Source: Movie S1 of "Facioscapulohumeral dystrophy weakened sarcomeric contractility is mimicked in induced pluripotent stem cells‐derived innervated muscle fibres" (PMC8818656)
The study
The authors derive induced pluripotent stem cells from healthy donors and from patients with FSHD, an inherited muscle disease, differentiate them into muscle fibres together with motor neurons, and compare gene expression and muscle function.

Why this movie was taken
It belongs to the live imaging of fibre movement and calcium in these cultures. Cells were loaded with the dye Fluo8-AM (green, brighter when calcium rises; excited at 488 nm) and imaged at 10×; calcium recordings were made at day 45 of differentiation. One panel, one field. The file does not say whether the cells are control or FSHD. The paper gives 151 frames, one every 200 ms for 30 s, but the printed clock runs from 0 to 2 min 30 s (1 s per frame), so the true timing is uncertain. The scale bar appears to read 1000 µm, which looks too large for 10× and may be uncalibrated.

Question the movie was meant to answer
Do the fibres in this culture move or change in calcium signal over the recording, and if so where, how far and how often?

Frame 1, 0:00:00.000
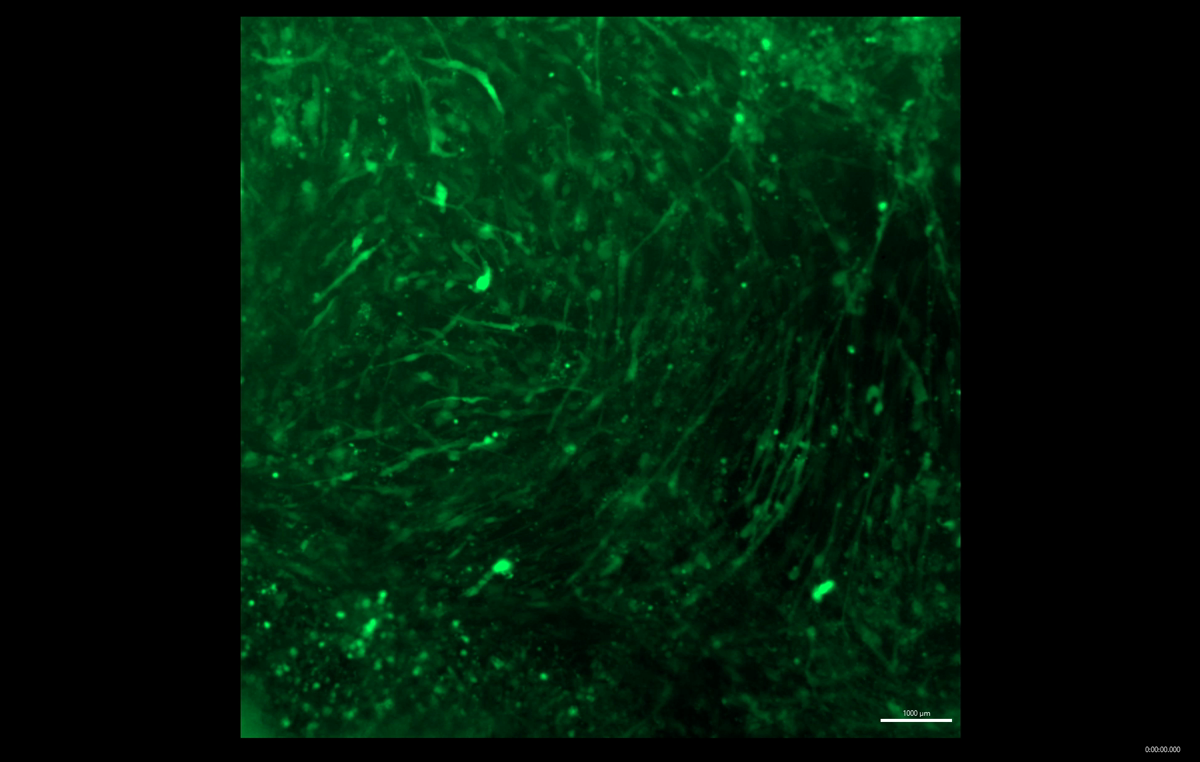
This culture is a human nerve-muscle system built from iPSCs, in which muscle fibres have matured alongside motor neurons for about 45 days. In such co-cultures, a motor neuron that fires releases acetylcholine, which depolarises the fibre membrane. Voltage sensors there open ryanodine receptors, calcium leaves the sarcoplasmic reticulum and binds troponin, and the fibre shortens until SERCA pumps the calcium back. Immature fibres can also fire without nerve input. Fluo8 is trapped inside any live cell whose esterases cleave it, so the recording can report both the calcium rise and the shortening it drives.

At this moment most fibres carry a low, fairly even signal, compatible with resting calcium. Long thin cells lie side by side in a sweeping arc, an arrangement that would let neighbours pull along a shared axis, while those on the opposite side of the field are shorter and less ordered. Thin strands joining cell clumps could be neurites or narrow fibres; without a neuronal marker I cannot tell. A few spindle-shaped and rounded cells are much brighter, but one frame cannot separate high calcium from heavy dye loading, cell thickness or dying cells. Whether anything contracts or fires must come from the frames ahead.

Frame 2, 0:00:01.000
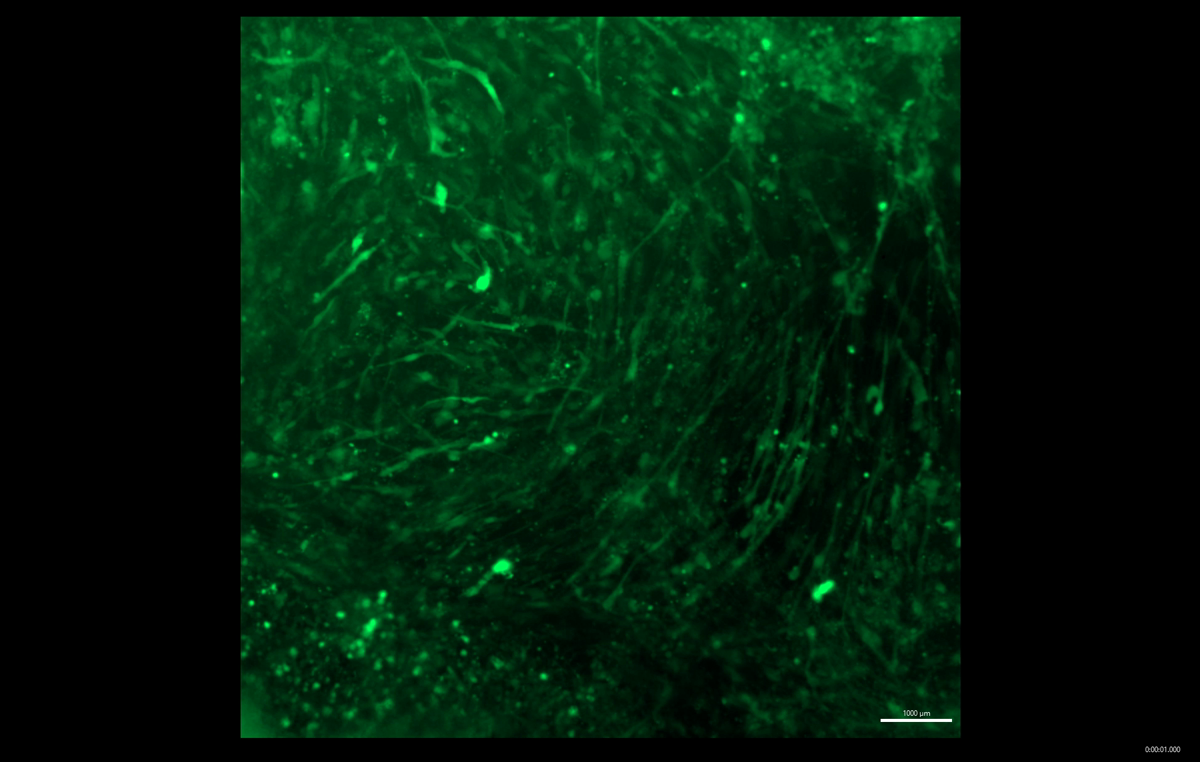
A few individual cells have raised their calcium, each along its visible length, while the fibres beside them stay at rest. At the inner edge of the arc, a slender cell with a branched end, barely distinguishable before, now stands out from its surroundings. A long fibre near the top of the culture brightens too, as does the thin process running into a hooked cell on the outer side of the arc. Each lights up in place, so this is a signal change rather than a cell moving in.

Filling a whole cell within one frame suits an action potential that spreads along the membrane and triggers calcium release, probably from the sarcoplasmic reticulum if these are fibres. The slender cells could instead be neurons admitting calcium through voltage-gated channels. Their scattered firing argues against one wave sweeping the culture. No clear shortening accompanies it, so contraction may be weak, delayed or absent. The brightest rounded cells look steady, but several already sit at the top of the recorded range, which would hide a further rise, so I cannot call them inactive.

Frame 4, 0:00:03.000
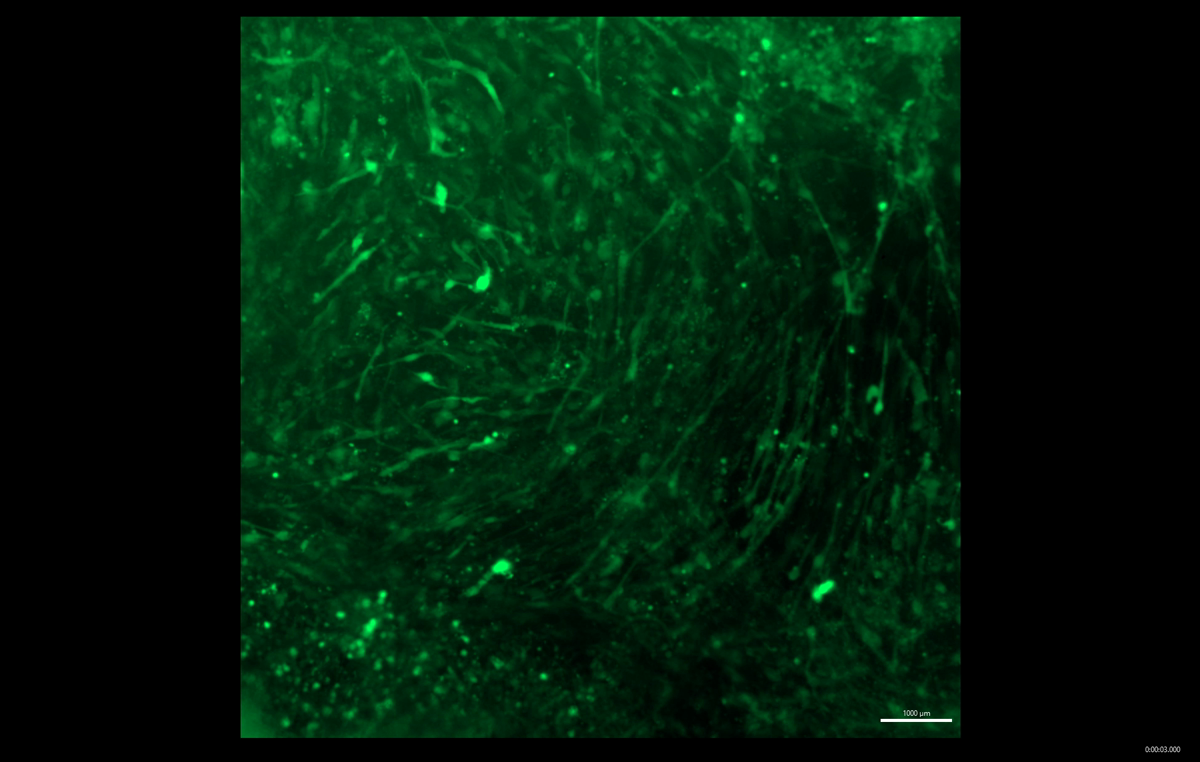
More cells join in, each raising its own calcium while its neighbours stay at rest, so the activity remains asynchronous. A short spindle-shaped cell inside the arc brightens within one frame, along with cells at the culture's margin opposite the arc and one of the forked strands meeting above the aligned fibres. A slender fibre close to the spindle cell and a compact cell with a long tapering process begin to rise in that same frame but climb more slowly and are brighter still one frame later. Only then does a small cell joined to the very bright hooked cell inside the arc by a thin strand light up. The long fibre near the top of the culture has begun to dim, as expected if calcium is being pumped back or extruded.

The spindle cell stays bright over two frames, so its rise is faster than its recovery; slow clearance, repeated firing or lingering dye binding could each explain that. The compact cells with thin processes may be neurons, but shape alone cannot prove it. Staggered onsets suggest independent or local drive rather than a shared trigger. The cells hold their positions, with no clear shortening.

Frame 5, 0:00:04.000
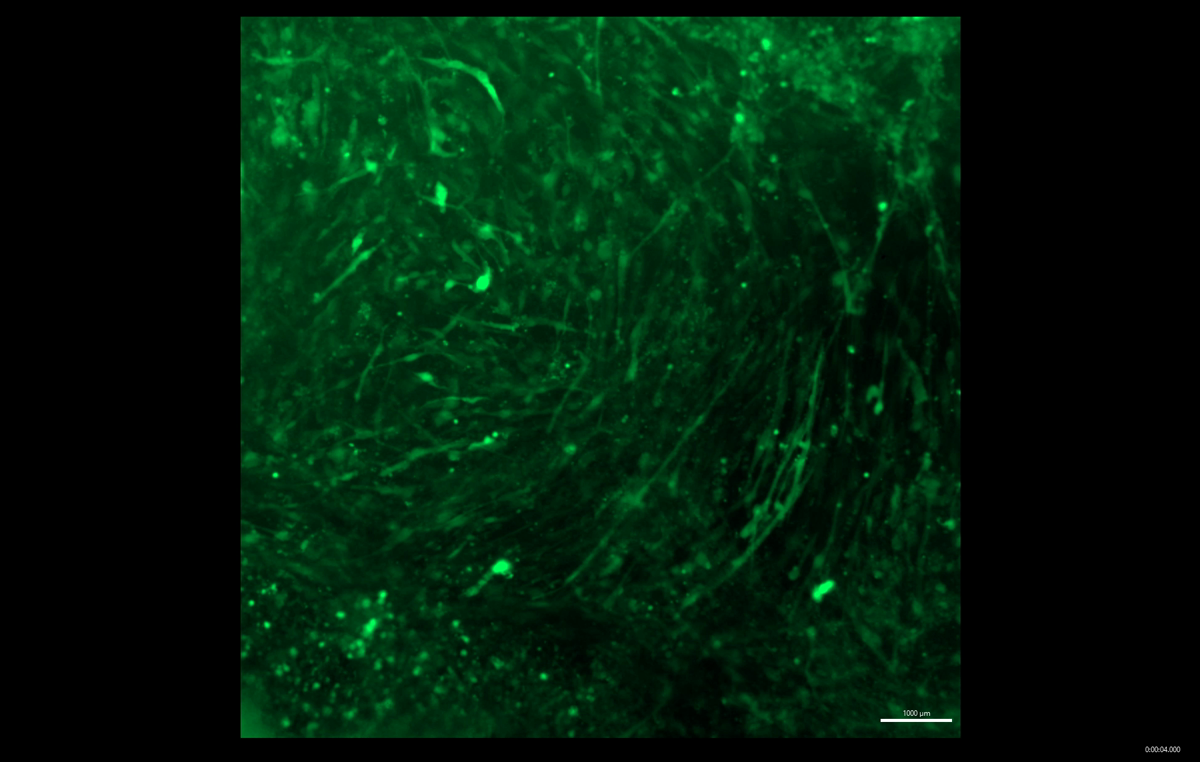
The aligned fibres of the arc now raise their calcium as a group. Several neighbouring strands below the forked junction brighten along most of their length in one frame, and a separate long fibre nearer the arc's centre, running through a broad cell, lights up at the same time. This qualifies my earlier reading of independent firing: here neighbours act together. A shared motor axon could recruit them, gap junctions could couple them as in other immature muscle, or some strands could be branches of one fused myotube. The rise fills each strand too quickly to show where it began, which fits an electrically spread signal better than slow calcium diffusion.

Near the top of the culture, a thick curved fibre also brightens, while the spindle cell and a compact cell with a tapering process dim as their calcium falls. Bright spots along the active bundle keep their spacing, so no measurable shortening accompanies this rise yet.

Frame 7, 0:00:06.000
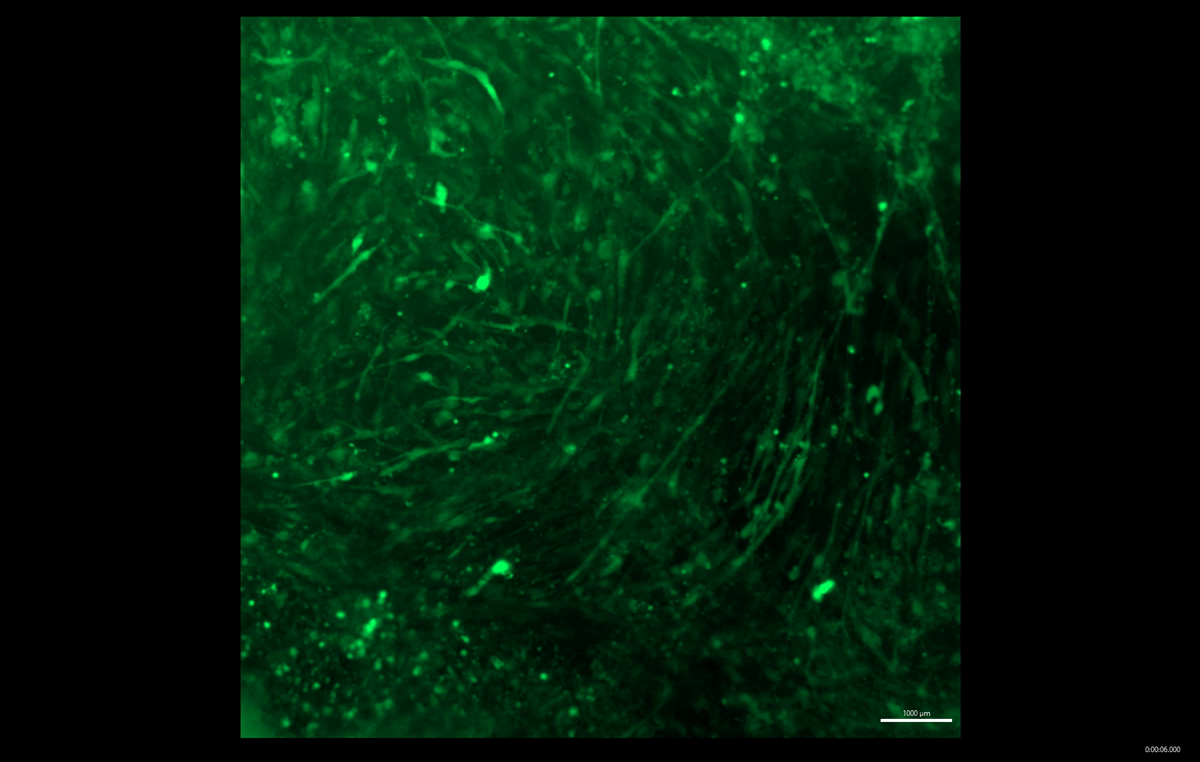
The aligned bundle is now clearing its calcium: its strands filled within one frame but fade stepwise over the next two and are still visible at the end. Fast release and slower removal fit a muscle calcium transient, with SERCA probably returning calcium to the reticulum, though dye unbinding may stretch the tail. The strands fade together, which supports a shared or coupled drive.

As the bundle recovers, thin fibres on its outer side brighten along their length in the latest frame. Their delay suggests that they belong to a separate unit, not that a wave crossed the arc. At the opposite margin, a spindle-shaped cell and its long, thin process also light up, while the small cell tethered to the hooked cell and a branched strand near the top dim. Activity therefore keeps shifting between cells and small groups. The bundle's bright spots keep their spacing, so I still see no clear shortening during this transient.

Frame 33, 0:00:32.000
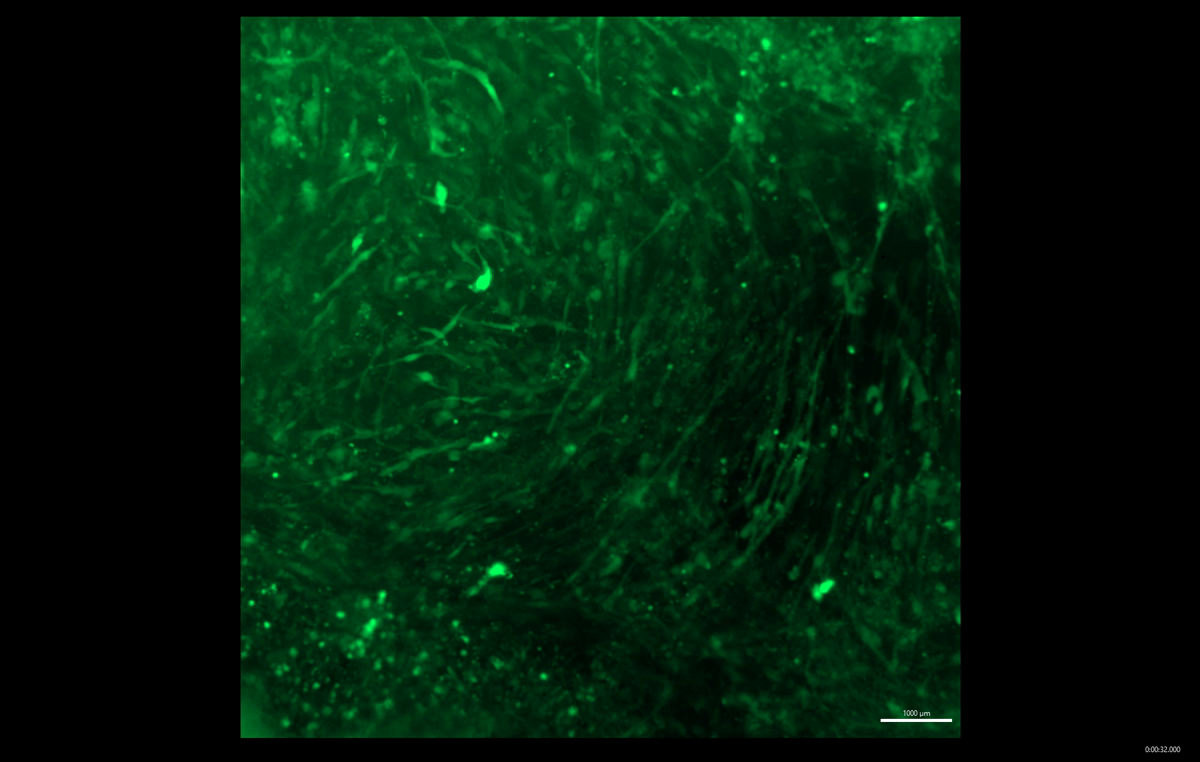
The aligned bundle is firing repeatedly and almost regularly. After 0:00:04 its strands fill together near 0:00:11, 0:00:17, 0:00:24 and 0:00:29, about every 5-7 frames, and each rise has only partly cleared before the next. That the same neighbouring strands are recruited each time supports a fixed unit, through shared innervation, coupling or fusion, with stores that SERCA probably refills between events.

Other cells keep different time. The small tethered cell rises just after the bundle in two cycles and just before it in the last, so it does not look like its trigger. The long fibre through the broad cell fires only at 0:00:15 and 0:00:25, and the one near the top follows its own cycle. A forked cell inside the arc and the very bright hooked cell beside it, with its thin process, fire in the same frame at 0:00:19 and again at 0:00:31, so these two may be coupled or share an input.

A very bright tailed cell below the arc has slid its body toward its tail by about a third of a body length, while the beads of the tail hold still. The slide is smooth, unlike a twitch. The bundle itself still shows no clear shortening.

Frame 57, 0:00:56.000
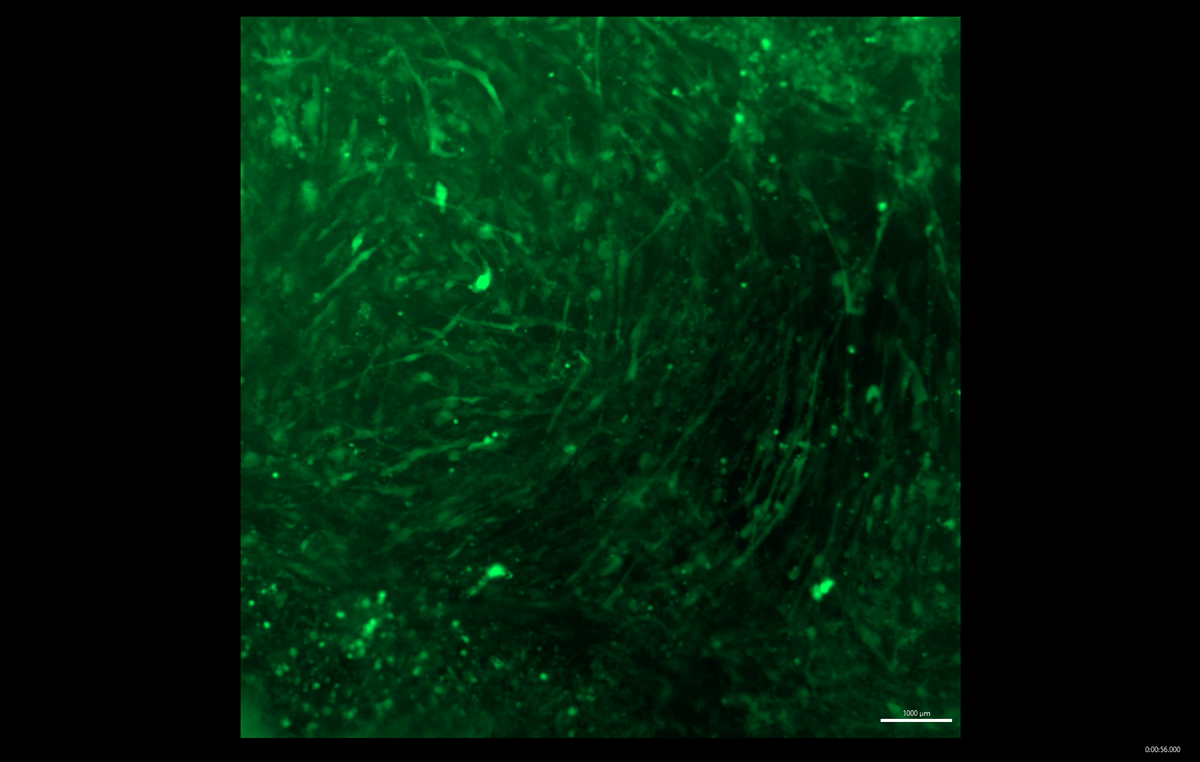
The aligned bundle has kept a steady rhythm: its strands fill together near 0:00:36, 0:00:42, 0:00:48 and 0:00:54, six frames apart, and are partly cleared by now. Such regularity suggests a pacemaking motor neuron or self-exciting coupled fibres, although the true interval depends on the uncertain time base.

The long fibre through the broad cell fires at 0:00:37 and 0:00:49, each time one frame after the bundle and skipping every second bundle firing. It could be receiving excitation from the bundle or a common source, or simply have a period about twice as long. The small tethered cell shifts position within the bundle's cycle, so its occasional lead is probably coincidence.

The forked cell and the hooked cell inside the arc fire together at 0:00:42 and 0:00:45, then fade together. Four joint firings make a shared input or a direct contact likely. The thin process entering the other hooked cell, outside the arc, flashes at 0:00:45 and then falls quiet.

One of the forked strands above the bundle is raised. The tailed cell's body has reached about half a body length from its start and is stopping, without twitching. The bundle still shows no clear shortening.

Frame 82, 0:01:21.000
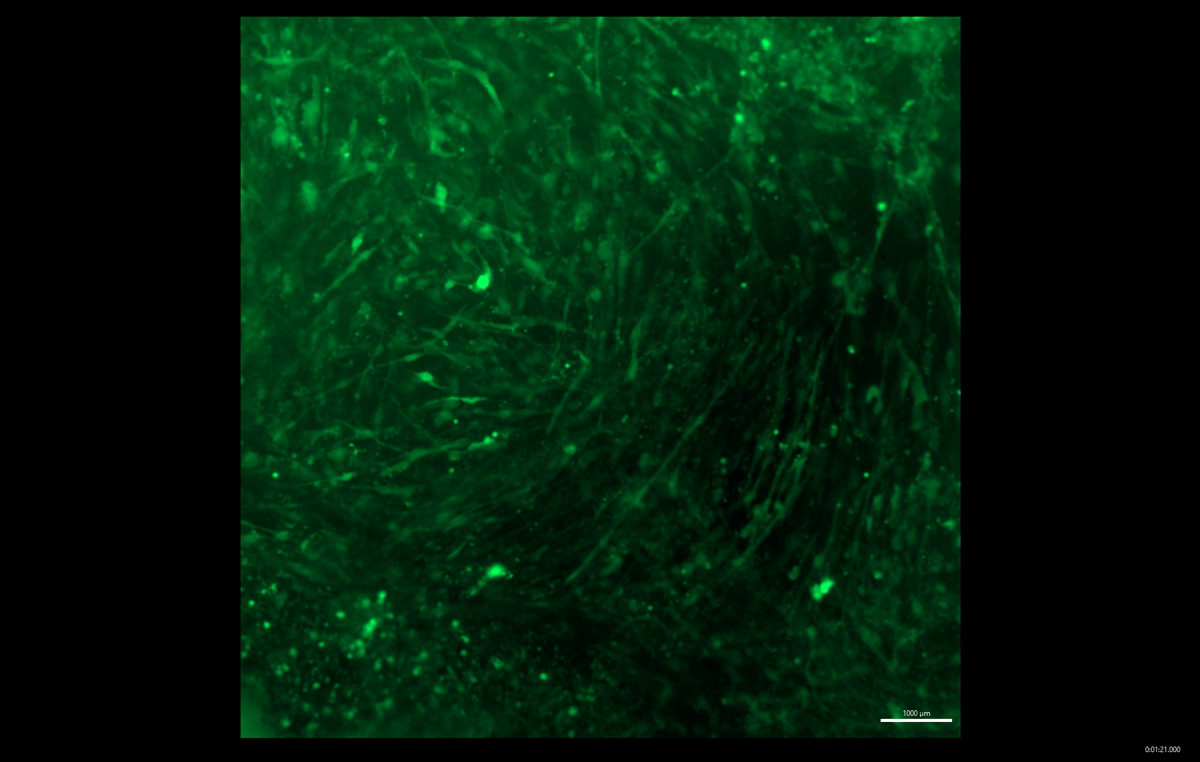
The aligned bundle holds its rhythm: its strands fill together at about 0:01:00, 0:01:06, 0:01:12 and 0:01:18, still six frames apart, and are partly cleared by 0:01:21. Each firing lifts the signal by a similar proportion, so the stores appear to refill between events. A rhythmic motor neuron or a self-exciting fibre remains the likely source.

The long fibre through the broad cell still follows the bundle by one frame at 0:01:01, but then fires one frame ahead at 0:01:11 and two frames behind at 0:01:20. This shifting order argues that it has its own drive and that its earlier alignment was temporary. The small tethered cell is also lit after the bundle.

The spindle cell inside the arc is raised again, having slowed to about one firing every eight frames for a while. The forked cell and the hooked cell beside it have stayed quiet, so their joint activity was a short episode. The very bright cell above the hooked cell has left the top of the recorded range and now shows repeated small rises and falls, so at least one of the brightest cells is active. The bundle's bright spots again keep their spacing, with no clear shortening.

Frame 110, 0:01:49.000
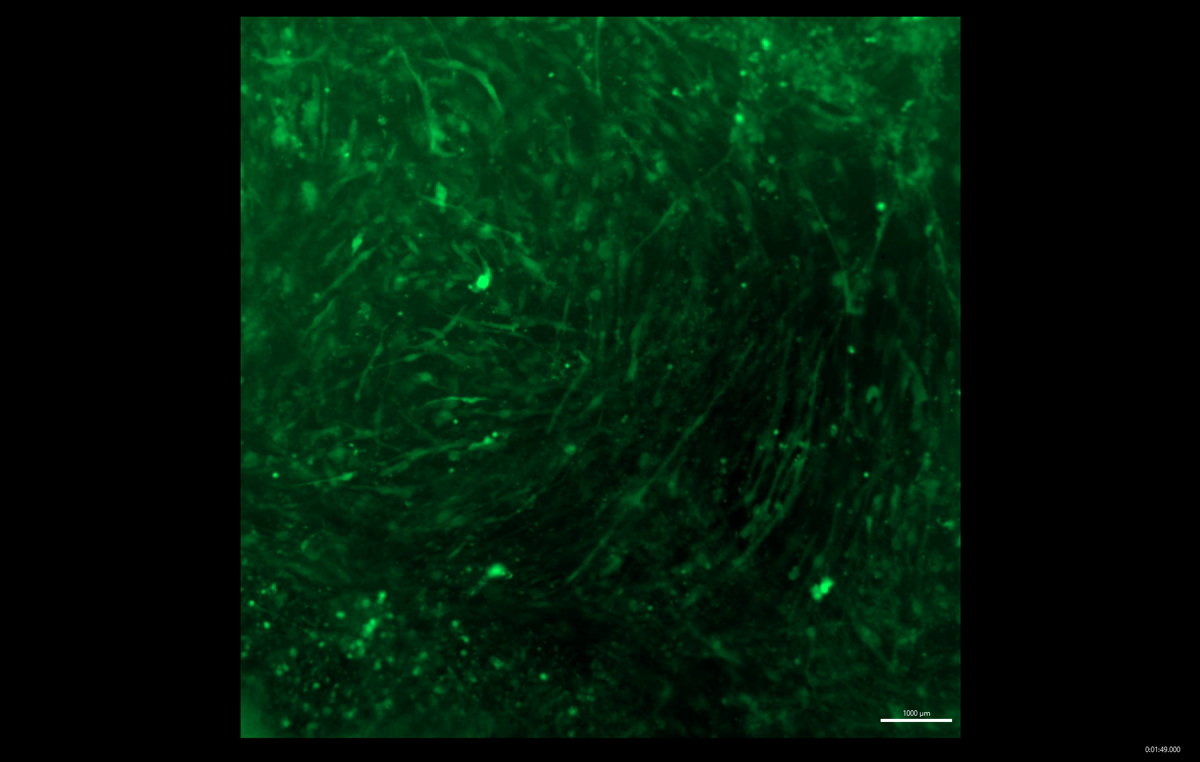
The aligned bundle goes on firing as a unit, near 0:01:24, 0:01:30, 0:01:35, 0:01:41 and 0:01:47, and fades stepwise by 0:01:49. Its cycle is still 5-6 frames, a sustained rhythm that suits a pacemaking nerve input or self-excitation by coupled fibres.

One frame after the latest bundle firing, the long fibre through the broad cell and one arm and the junction of the forked strands brighten. Excitation could be passing between them, but within this same stretch the long fibre also fired in step with the bundle and two frames ahead of it, which favours independent drive. The thick curved fibre near the top rises with the bundle, as it did at 4 s. It fires about every four frames, however, and has matched only about one bundle firing in three, so chance is enough to explain this.

The long fibre near the top is raised again, while the spindle cell and the tethered small cell have dimmed. The outer hooked cell's body is the fastest here, flashing about every three frames, while its thin process stays silent; they are probably two separate cells in contact. The bundle's bright spots keep their spacing, so calcium release still produces no visible shortening.

